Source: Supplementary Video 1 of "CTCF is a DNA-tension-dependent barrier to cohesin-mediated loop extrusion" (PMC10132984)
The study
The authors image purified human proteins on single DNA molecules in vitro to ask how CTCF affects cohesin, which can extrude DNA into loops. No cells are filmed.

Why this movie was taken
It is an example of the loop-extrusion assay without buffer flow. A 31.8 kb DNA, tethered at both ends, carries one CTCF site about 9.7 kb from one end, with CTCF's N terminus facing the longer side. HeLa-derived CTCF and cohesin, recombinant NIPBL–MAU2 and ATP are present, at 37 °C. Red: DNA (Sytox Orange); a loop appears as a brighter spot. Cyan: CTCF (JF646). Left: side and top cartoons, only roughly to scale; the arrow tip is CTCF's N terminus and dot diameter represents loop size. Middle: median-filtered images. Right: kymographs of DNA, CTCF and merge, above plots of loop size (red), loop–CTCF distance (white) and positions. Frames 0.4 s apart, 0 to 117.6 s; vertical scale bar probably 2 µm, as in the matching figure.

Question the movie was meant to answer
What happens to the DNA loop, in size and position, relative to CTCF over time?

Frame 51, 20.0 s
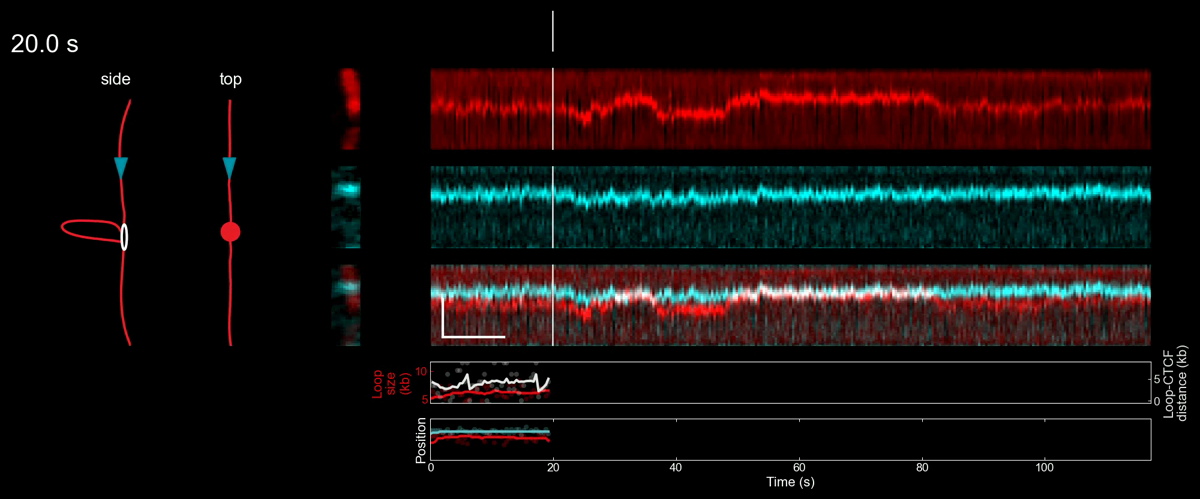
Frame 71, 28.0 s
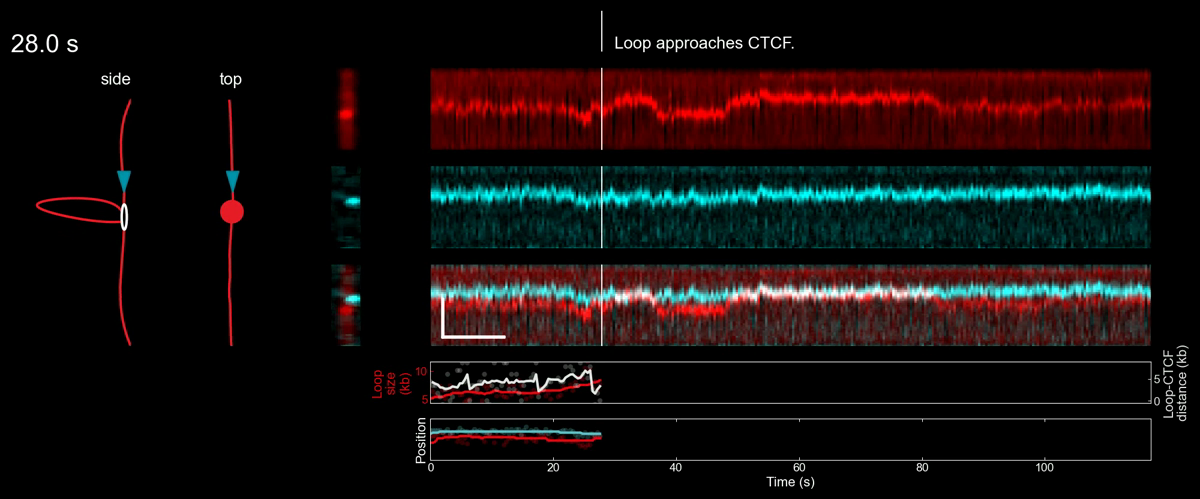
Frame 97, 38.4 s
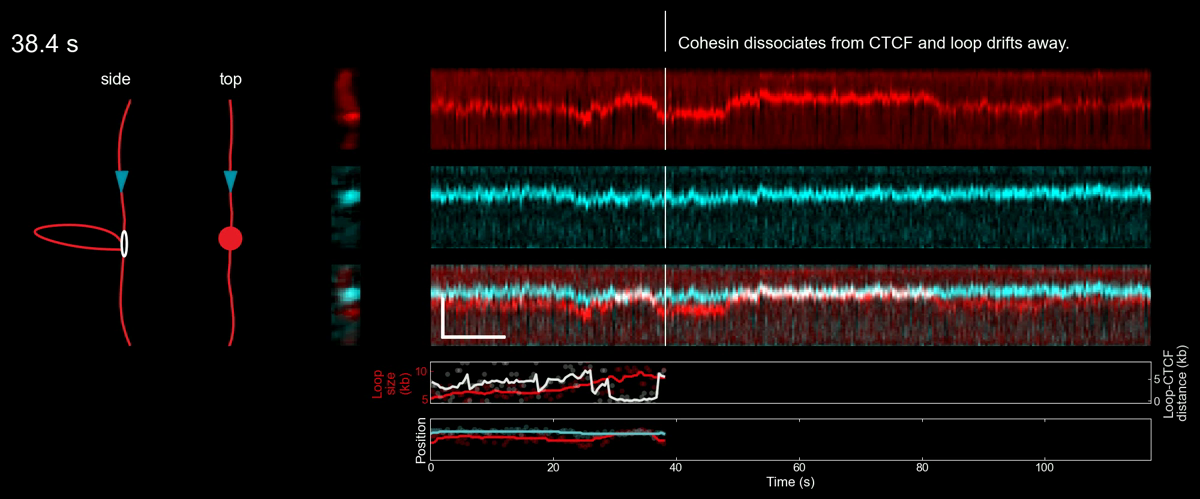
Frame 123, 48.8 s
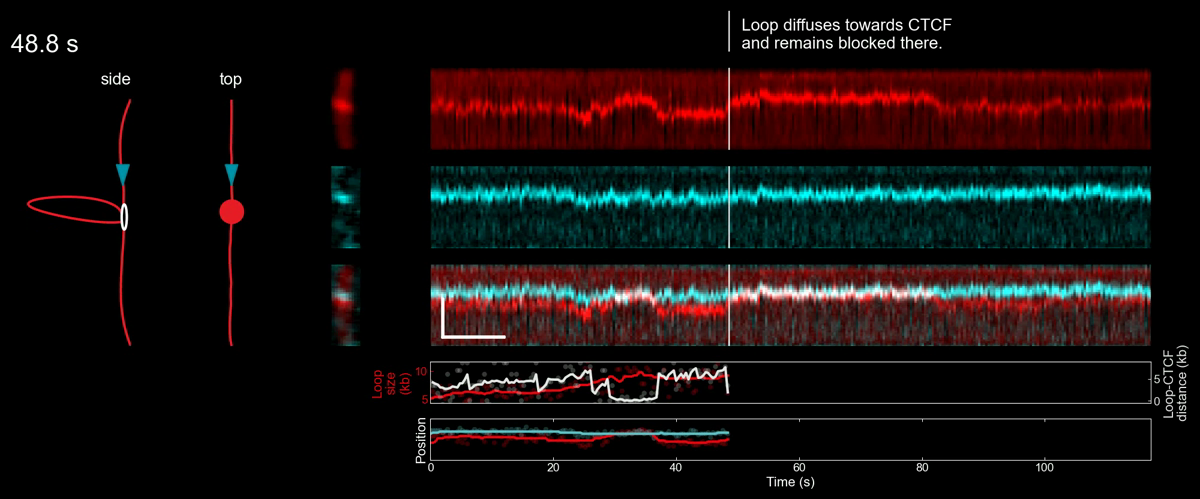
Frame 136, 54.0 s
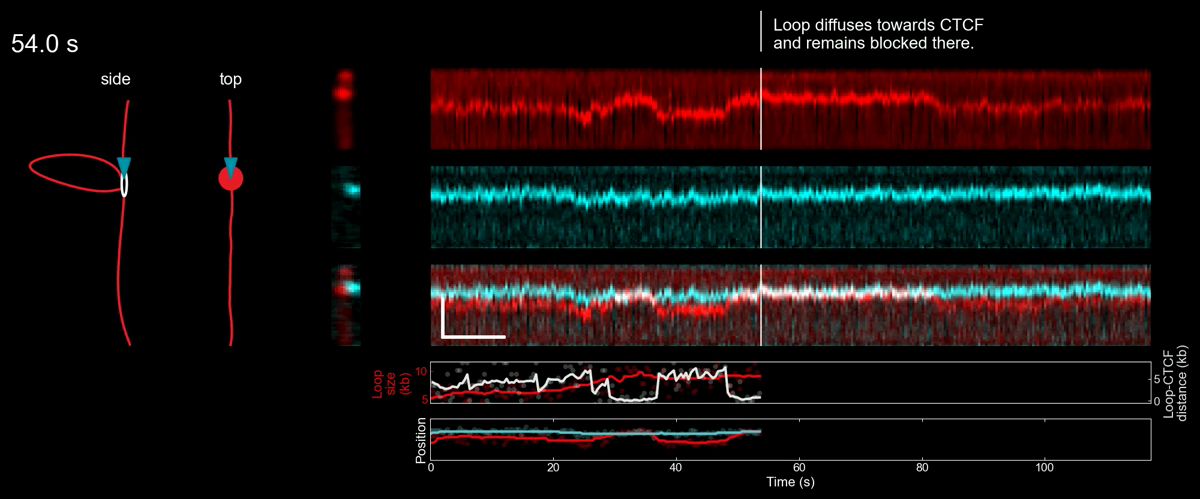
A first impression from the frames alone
Loop jumps several kilobases along DNA within about a second while largely keeping its size. Seen: near 30, 37 and 48 s the loop spot jumps toward, away from and again toward CTCF. By the arm estimates in the notes, one arm loses about 4-5 kb and most or all of it reappears in the other, while loop size changes little. Known: reeling on slack DNA runs at about 0.5-1 kb per second and should change loop size. Inference: cohesin can hold a loop yet let DNA pass through both sides at once, so loop position and loop size are controlled separately. Two reeling events that happen to balance are less likely at this speed.

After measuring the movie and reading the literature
Cohesin's DNA loop hops without net size change
In one filmed molecule, a DNA loop held by cohesin twice hops about 4 thousand base pairs within one to two seconds and ends at nearly the same size because one side gains what the other loses, but whether DNA passes through both sides at once or slips out on one side and is reeled in from the other is not resolved.

The mechanism cannot be settled from these movies: the tests it needs, labelled cohesin and ATP blockade after looping, are absent. What can be settled is whether the loop moves while keeping its size.

It does, in two of the three jumps named, in one molecule. At 36.0-37.2 s the spot moves about 0.7 um away from CTCF, stays 11 s, and returns at 48.0-49.6 s. A fit of two arms plus loop gives the CTCF-side arm +4.4 kb, the far arm -3.9 and the loop -0.55 (95% -1.8 to 0.4), reversing on return. Kymograph pixels give a slightly larger loop loss (-1.1) and regain (+1.3), so size is largely, not exactly, kept. The same fit detects the genuine shrinkage at 83 s. CTCF, a mark fixed 9.7 kb from one end, stays put within about 2 px, although 4 kb added to the spot should shift it about 8 px (prediction inferred). Bowing, drift and a loop-CTCF bridge are therefore out. The 30 s jump is slower and includes about 2 kb of growth.

That DNA passes both sides at once does not follow. Across nine arm-exchange events in three movies, loop size in transit lies below the line between its plateaus in eight, mean -1.45+-0.38 kb, far outside a plateau null. Five are individually significant, all in Videos 2 and 4, where moves are slower; in one, DNA first enters the far arm and only then leaves the other. This is slip, then reeling. Videos 3 and 5 gave no such events.

The main movie does not itself show this dip. At 37 s the excursion is slightly positive (two frames), and slip-first models fit worse than simultaneous transfer; reel-first at 2-4 kb/s fits better than either. At 48 s slip-first at 2 kb/s is only slightly better. These rates are at or above the top of the paper's range. So simultaneous passage remains possible for the 37 s event in particular.

The captions call the moves drift and diffusion. Steady diffusion describes this molecule poorly: for 11 s between hops the spot is as still as CTCF, so movement is intermittent.

The paper plots this molecule in Fig. 2c, shows related traces in Fig. 3 and Extended Data Figs 4, 8 and 9, and discusses slippage, but I found no arm-resolved account. Golfier et al. used the same three-part analysis and found large slips rare; free cohesin sliding is known. What is left as new is small: an arm balance for two hops of one molecule.

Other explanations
1. Simultaneous passage through both grips (about 30%): for, speed about 3 kb/s at 37 s, no dip there, captions say 'drifts' and 'diffuses'. Against: dips in 5 of 9 events overall; and between jumps the spot is static for 11 s (slope -0.04 px/s, SD 1.8 px, CTCF 2.1), where a free diffuser of that speed would wander about 11 kb (inference). Any sliding is intermittent in this molecule.
2. Two cohesins or nested loops exchanging DNA (about 5%): cohesin unlabelled, cannot be excluded.
3. Bowing, tether drift or surface sticking (3%): CTCF does not follow and both arms change DNA; sticking could help hold the spot at 37-48 s.
4. Loop-CTCF bridge enclosing the intervening DNA (<2%): predicts about 4 kb more in the spot and an 8-px CTCF shift; neither seen.
5. Filter or display artefact (<1%): the raw spot track shows the move.

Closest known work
Nearest opened: PMC10132984 (source): same event plotted and captioned; left as new, only the per-arm balance, the CTCF-height check and the finding that the spot is static between hops.
PMC7316503 (Golfier 2020, passages opened): same three-part loop/arm method and loop position; slips over 2 kb rare (3 cases in metaphase, 0 in interphase); no size-conserving hops in the passages read.
PMC5167347 (Davidson 2016, passages opened): non-looping cohesin diffuses at 1.72 um2/s, similar with and without ATP; no held loop.
PMC10132971 (Smc5/6, passages opened): monomers translocate at 1.5 kb/s and some diffuse; no loop.
From memory, not opened: the later Barth et al. report on SMC direction switching, which I recall separates extrusion, slipping and diffusion by the same arm analysis and probably covers this. Four searches did not return it.

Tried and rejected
First dip test used the lower plateau as reference and hand-picked windows, so was biased; replaced by the position-defined test with a null, which gives the same mean but shows no significant dip in the main movie. Partition crash on kymograph, rerun. Plot-dot extraction abandoned. Three-frame displacement list spoiled by mis-tracked early frames. Sequential models cut off in a check, rerun in a check. Bridging, bowing and display offset tested and rejected.

